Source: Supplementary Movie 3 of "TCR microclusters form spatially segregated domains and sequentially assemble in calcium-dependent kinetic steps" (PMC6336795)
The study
The authors place living T cells (mostly the human Jurkat line) on glass coated with anti-CD3 antibody, which triggers the T cell receptor. They film microclusters, the small protein clusters that form at the contact surface, to study how their components are arranged and when they arrive.

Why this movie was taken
It is part of the basic description of microclusters by live super-resolution imaging. One Jurkat cell expresses ZAP70-Emerald (green), a kinase that binds the T cell receptor, and SLP76-Halo labelled with JF646 (red), an adaptor protein of the LAT-associated signalling complex. TIRF-SIM shows only the cell surface close to the glass, at about 100 nm resolution. The large view shows the contact surface; the three insets at right are zoomed-in views of the white boxes. One frame per second, 60 frames (about 1 min), at 21 °C according to the methods for the related figure. No clock or scale bar is visible in the supplied frames; the time since contact is not given.

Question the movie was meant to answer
Where and when do the ZAP70 and SLP76 signals appear at microclusters, and how do the two compare in time and position?

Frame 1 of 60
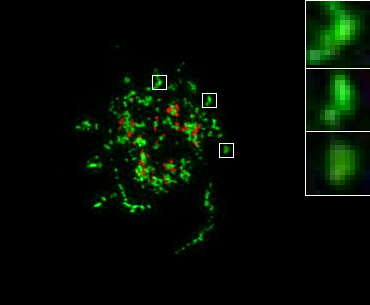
The Jurkat cell is pressing its membrane onto anti-CD3, which substitutes for antigen and gathers T cell receptors into signalling microclusters. From other work, Lck phosphorylates the receptor's ITAM tails, ZAP70 docks on them through its tandem SH2 domains and, once active, phosphorylates LAT. Phosphorylated LAT then binds Gads, which brings in SLP76, a scaffold for PLCγ1, Vav and Nck that links the receptor to calcium release and actin assembly. ZAP70 therefore reports engaged, phosphorylated receptor, and SLP76 reports the assembled LAT complex. The experiment asks whether the second signal lags the first, and whether the two share one domain or sit side by side.

The cell is already signalling, as ZAP70 clusters are scattered over most of the footprint. Patches and beaded lines of ZAP70 at its margin probably mark membrane that touched the glass recently. SLP76 is concentrated at interior clusters, where it mostly abuts or partly overlaps ZAP70 rather than matching it exactly. The three boxed peripheral clusters are dominated by ZAP70, with at most a trace of SLP76 in the lowest. This pattern would fit younger edge clusters that have yet to recruit SLP76, but one frame cannot establish order; weaker SLP76 labelling or clusters that never recruit it remain possible.

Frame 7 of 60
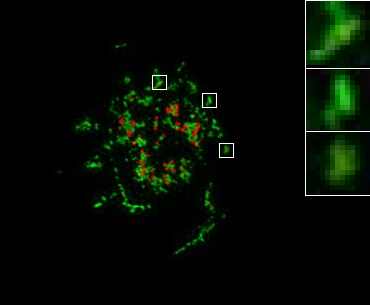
SLP76 is beginning to show at two of the three boxed edge clusters, about where ZAP70 already sits. Over these six seconds the uppermost cluster gains a mixed ZAP70–SLP76 signal near its brightest part, and the lowest strengthens its initial trace, while the middle one remains almost purely ZAP70. This is what a lag would look like if active ZAP70 must phosphorylate LAT before Gads can bring in SLP76, with each cluster on its own schedule. The gain is small and needs to persist. Loss of ZAP70 does not create it: most of the dimming is a single step between frames 1 and 2 that affects both labels, after which ZAP70 in the middle and lowest clusters holds steady.

Interior SLP76 also rises by roughly a fifth beside ZAP70. The clusters hardly move, so the added signal probably reflects binding from the cytosol rather than clusters sliding together. Meanwhile, ZAP70 appears or extends in small spots beyond the main footprint and along the lower margin, without evident SLP76, probably where membrane is making fresh contact.

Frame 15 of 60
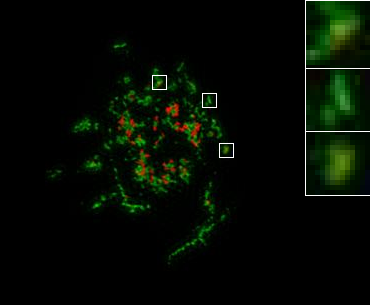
The LAT complex is now assembling at more of the edge clusters, and the SLP76 gain seen by frame 7 has held for another eight seconds, so it was not flicker. At the uppermost boxed cluster, SLP76 climbs steadily through the interval, mostly along the flank facing the cell centre, while ZAP70 stays on the outer side. That begins to resemble the side-by-side arrangement of the interior clusters. The lowest cluster also gains SLP76 and keeps its overlapping signal. The middle one still has no clear SLP76. Its ZAP70 holds until frame 14 and drops only at frame 15, when the whole contact softens, so this is probably a brief focus change and not kinase release.

Small SLP76 spots also emerge on both marginal ZAP70 lines and in a cluster at the nearby edge, where ZAP70 was already present. This supports a lag of at least several seconds. Farther out, ZAP70 builds a new patch from a faint spot, and the lower line lengthens, both without evident SLP76, probably as fresh membrane engages anti-CD3.

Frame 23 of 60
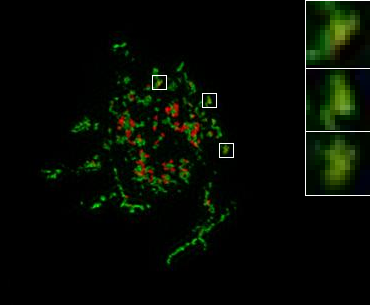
The last boxed cluster, the middle one, is now recruiting SLP76 after at least 15 seconds with ZAP70 nearly alone. The signal starts to climb at frames 16–17, is about halfway up by frame 20 and is strong by frame 23, rising over only six or seven seconds. It spreads along the main body, closely overlapping ZAP70, while the inner foot stays more ZAP70-rich. ZAP70 recovers by frame 19 as the contact sharpens again, which fits a brief focus change. SLP76 began rising while the image was still soft, so refocusing alone cannot explain its arrival.

Because this cluster started without clear SLP76, it gives the best evidence so far that the LAT complex follows ZAP70. The wait probably covers ZAP70 activation and LAT phosphorylation until enough Gads–SLP76 binds; the steep rise would then suit a cluster that assembles cooperatively. The uppermost cluster keeps its inward-facing SLP76 flank, and the lowest stays overlapping.

Interior SLP76 levels off, but interior ZAP70 has lost more than a quarter since frame 2, from bleaching or net kinase release. The outermost ZAP70 patch meanwhile enlarges and the lower marginal line becomes more continuous, still mostly without clear SLP76, as expected for newer receptor engagement.

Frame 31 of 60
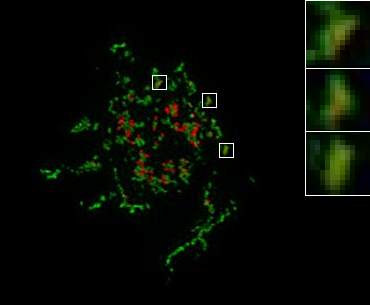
The middle boxed cluster holds the SLP76 it gained by frame 23, so its recruitment was lasting, and the complex now begins to sort within the cluster. Total SLP76 stays near its new level, but it becomes prominent in the core and lower, inward-facing part and weakens at the top, while ZAP70 still marks the top and outer edge. The inner foot that was mostly ZAP70 grows more mixed. ZAP70 dimming adds to the contrast, but the opposite SLP76 trends at core and top suggest that LAT complexes are separating from a receptor domain they first overlapped. The uppermost cluster keeps a similar inward bias, whereas the lowest remains largely overlapping, so separation is not uniform.

New ZAP70 spots appear beyond the tip of the lower marginal line and outside the nearby edge, without visible SLP76, probably marking fresh receptor engagement by exploratory protrusions. Interior clusters hold their places, but their ZAP70 keeps fading and their SLP76 slips by about a tenth, so their composition is not strictly steady.

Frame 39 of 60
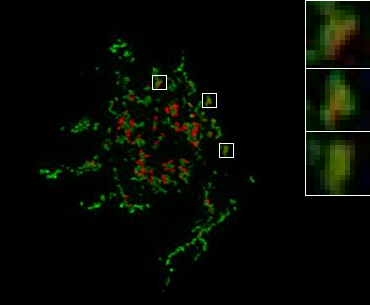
The LAT complex starts to assemble along the lower marginal line: from about frame 33, beads in its long-established middle stretch gain SLP76 after more than half a minute with ZAP70 nearly alone. The newer tip remains almost purely ZAP70, so the older membrane seems to mature first.

SLP76 at the uppermost boxed cluster extends past the edge of its ZAP70 domain as a dim fringe on the inward-facing flank. The fringe began to form earlier, and SLP76 there grows only slightly now; it stands out more because ZAP70 on that flank keeps falling while the outer side holds more of it. LAT complexes therefore probably persist beside the engaged receptors, perhaps held together by multivalent LAT–Grb2–SOS1 scaffolding with SLP76 bound to it (PMC6624021).

The middle cluster keeps its SLP76, with small dips such as frame 35, and its inward offset from the main ZAP70 body holds. Its ZAP70-rich inner foot is distinct again, so SLP76 lies between that foot and outer ZAP70. The lowest cluster still overlaps.

At the margin, ZAP70 strengthens in the isolated outer spot, beyond the lower line's tip and along a thin extension at the upper edge, without clear SLP76, consistent with continuing fresh receptor engagement. Interior clusters stay in place while their ZAP70 fades further.

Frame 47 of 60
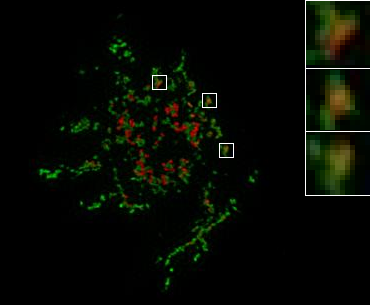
The LAT complex settles for now into a subregion of the lowest boxed cluster, the one that had stayed largely overlapping. From about frame 40 SLP76 favours the upper part, displaced mainly along the cell edge and slightly outward, leaving a ZAP70-rich lower tail. The shift is modest and wavers, but it suggests that partial separation need not point toward the cell centre, so inward transport alone would not explain it. Local LAT assembly beside the receptors probably contributes.

The middle cluster retains an SLP76-rich core, offset inward from its main ZAP70 body, between ZAP70 at its top and inner foot. The uppermost keeps its SLP76 fringe, which is clear again at frame 47 after wavering. Exchange of molecules or small membrane movements could cause such fluctuations.

Along the lower marginal line, the middle stretch keeps gaining SLP76 while the tip and side branch do not. ZAP70 still gains ground at the margin: a second spot joins the isolated outer one, and another faint spot appears far beyond the upper edge, both without visible SLP76. The outer patch followed since frame 15 also lacks clear SLP76, so its delay exceeds 30 seconds, if recruitment happens there at all.

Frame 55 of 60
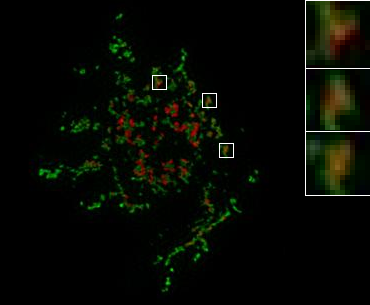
The LAT complex continues to spread along the lower marginal line, though the gain is now levelling: beads of the middle stretch carry clear SLP76, while the line's outer tip and side branch stay mostly ZAP70. The older part of the contact is probably maturing first, repeating the ZAP70-then-SLP76 order on a larger scale.

In the middle boxed cluster, SLP76 holds its position in the core and inward-facing flank, with ZAP70 at the top, outer side and foot, so the arrangement is stable. The uppermost also keeps its inner SLP76 fringe. In the lowest, SLP76 brightens at frames 48–49, still favouring the upper part, then the bias relaxes: the signals overlap through frames 51–54, and SLP76 is central at frame 55. That cluster is therefore weak evidence against inward transport.

ZAP70 strengthens clearly in the spot far beyond the upper edge, and a faint new spot appears outside the edge near the lowest box, both without visible SLP76, consistent with new receptor engagement. Interior clusters stay in place, but ZAP70 goes on fading there even as it brightens at new sites.

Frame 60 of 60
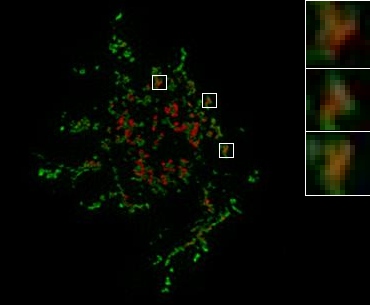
The contact has largely settled, and these last five seconds mostly test whether the earlier patterns hold. In the middle boxed cluster, SLP76 stays between the ZAP70-rich inner foot and the ZAP70 at its top and outer side, still offset toward the inward flank. The uppermost keeps its inward SLP76 bias, despite broad mixing across its body at frame 60. The lowest overlaps, with its balance flickering. LAT complexes therefore probably sit beside engaged receptors while partly intermixing with them, rather than forming a fully separate domain.

At the margin, the faint ZAP70 spot outside the edge near the lowest box persists and brightens, so it was probably genuine new engagement. A few mixed points in the upper outer patch hint at SLP76 arriving there, too weakly to be sure.

Over the minute, ZAP70 precedes SLP76 at the edge by variable times: a few seconds to about 20 seconds in the boxed clusters and more than half a minute on the lower line. This fits receptor-first assembly, but the movie does not test whether ZAP70 activity causes it. Interior sites have meanwhile lost about 60% of their ZAP70 signal since frame 2, while the newest outer sites have brightened, so bleaching at old sites, kinase release, or both shape the final pattern.

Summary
Anti-CD3 clusters T cell receptors. From other work, ZAP70 docks on their phosphorylated tails and phosphorylates LAT, which recruits SLP76 through Gads. This cell was already signalling at frame 1: interior clusters carried SLP76 beside ZAP70, while edge clusters held mostly ZAP70.

Edge clusters then gained SLP76 on separate schedules. The uppermost boxed cluster began by about frames 5–7 (4–6 s) and strengthened through frame 15. The lowest built on an initial trace. The middle one stayed nearly pure ZAP70 to frame 15, then gained SLP76 from frames 16–17 (15–16 s), half its rise by frame 20 and most of it by frame 23. SLP76 there first overlapped ZAP70, then from about frame 31 sat steadily on the inward side of the main body; the uppermost kept an inward bias throughout, and the lowest separated only briefly (frames 40–49).

Meanwhile, new ZAP70 spots and lines kept extending the margin, probably as fresh membrane engaged anti-CD3. The older stretch of the lower line gained SLP76 from about frame 33, levelling by frames 53–55. Interior clusters hardly moved while their ZAP70 faded by about 60%, so recruitment from the cytosol probably outweighed cluster transport.

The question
The movie answers partly. On timing, ZAP70 comes first at the edge: the middle boxed cluster (frames 1, 15, 23) and the lower line (frames 31, 47, 60) show ZAP70 well before SLP76. The delay varies from several seconds to about 15–20 s in the boxes and more than half a minute on the line. These are minimum delays, because ZAP70 was already present at frame 1 in the boxed clusters and much of the line; weaker SLP76 detection could lengthen the apparent lag. Interior clusters cannot be ordered, because both signals were there at the start. On position, SLP76 appears at existing ZAP70 clusters, then partly overlaps and partly abuts ZAP70, most clearly in the uppermost cluster at frame 47. Separation is incomplete, and the lowest cluster shows little. Causation is untested.

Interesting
First, SLP76 lies toward the cell centre in two of three boxed clusters, and in the middle one this offset develops after an overlapping phase. Actin flow might pull LAT complexes inward, as it moves LAT condensates on fluid bilayers (PMC6624021). My confidence is low with so few clusters. Measuring offset direction across many clusters, with and without actin inhibitors, would test this.

Second, the far outer patch beside the cell, faint at frame 15, enlarges yet lacks clear SLP76 at frame 60, whereas the patch just inward of it gains some from about frames 31–39. Thin protrusions may have limited LAT or Gads–SLP76 supply. I am fairly sure of the pattern, unsure of the cause. Longer imaging with labelled LAT and a membrane marker would separate limited supply from simple youth.

Third, interior ZAP70 sites richest in SLP76 keep only about a third of their early ZAP70, against about half at SLP76-poor interior sites. Uniform bleaching would not predict that difference. Activated ZAP70 is thought to leave receptor tails (PMC7949058), so mature clusters may release it yet retain LAT complexes, though cluster age and slow exchange with bleached molecules could mimic this. My confidence is low to moderate. Swapping fluorophores, lowering exposure and measuring recovery after photobleaching would distinguish these.

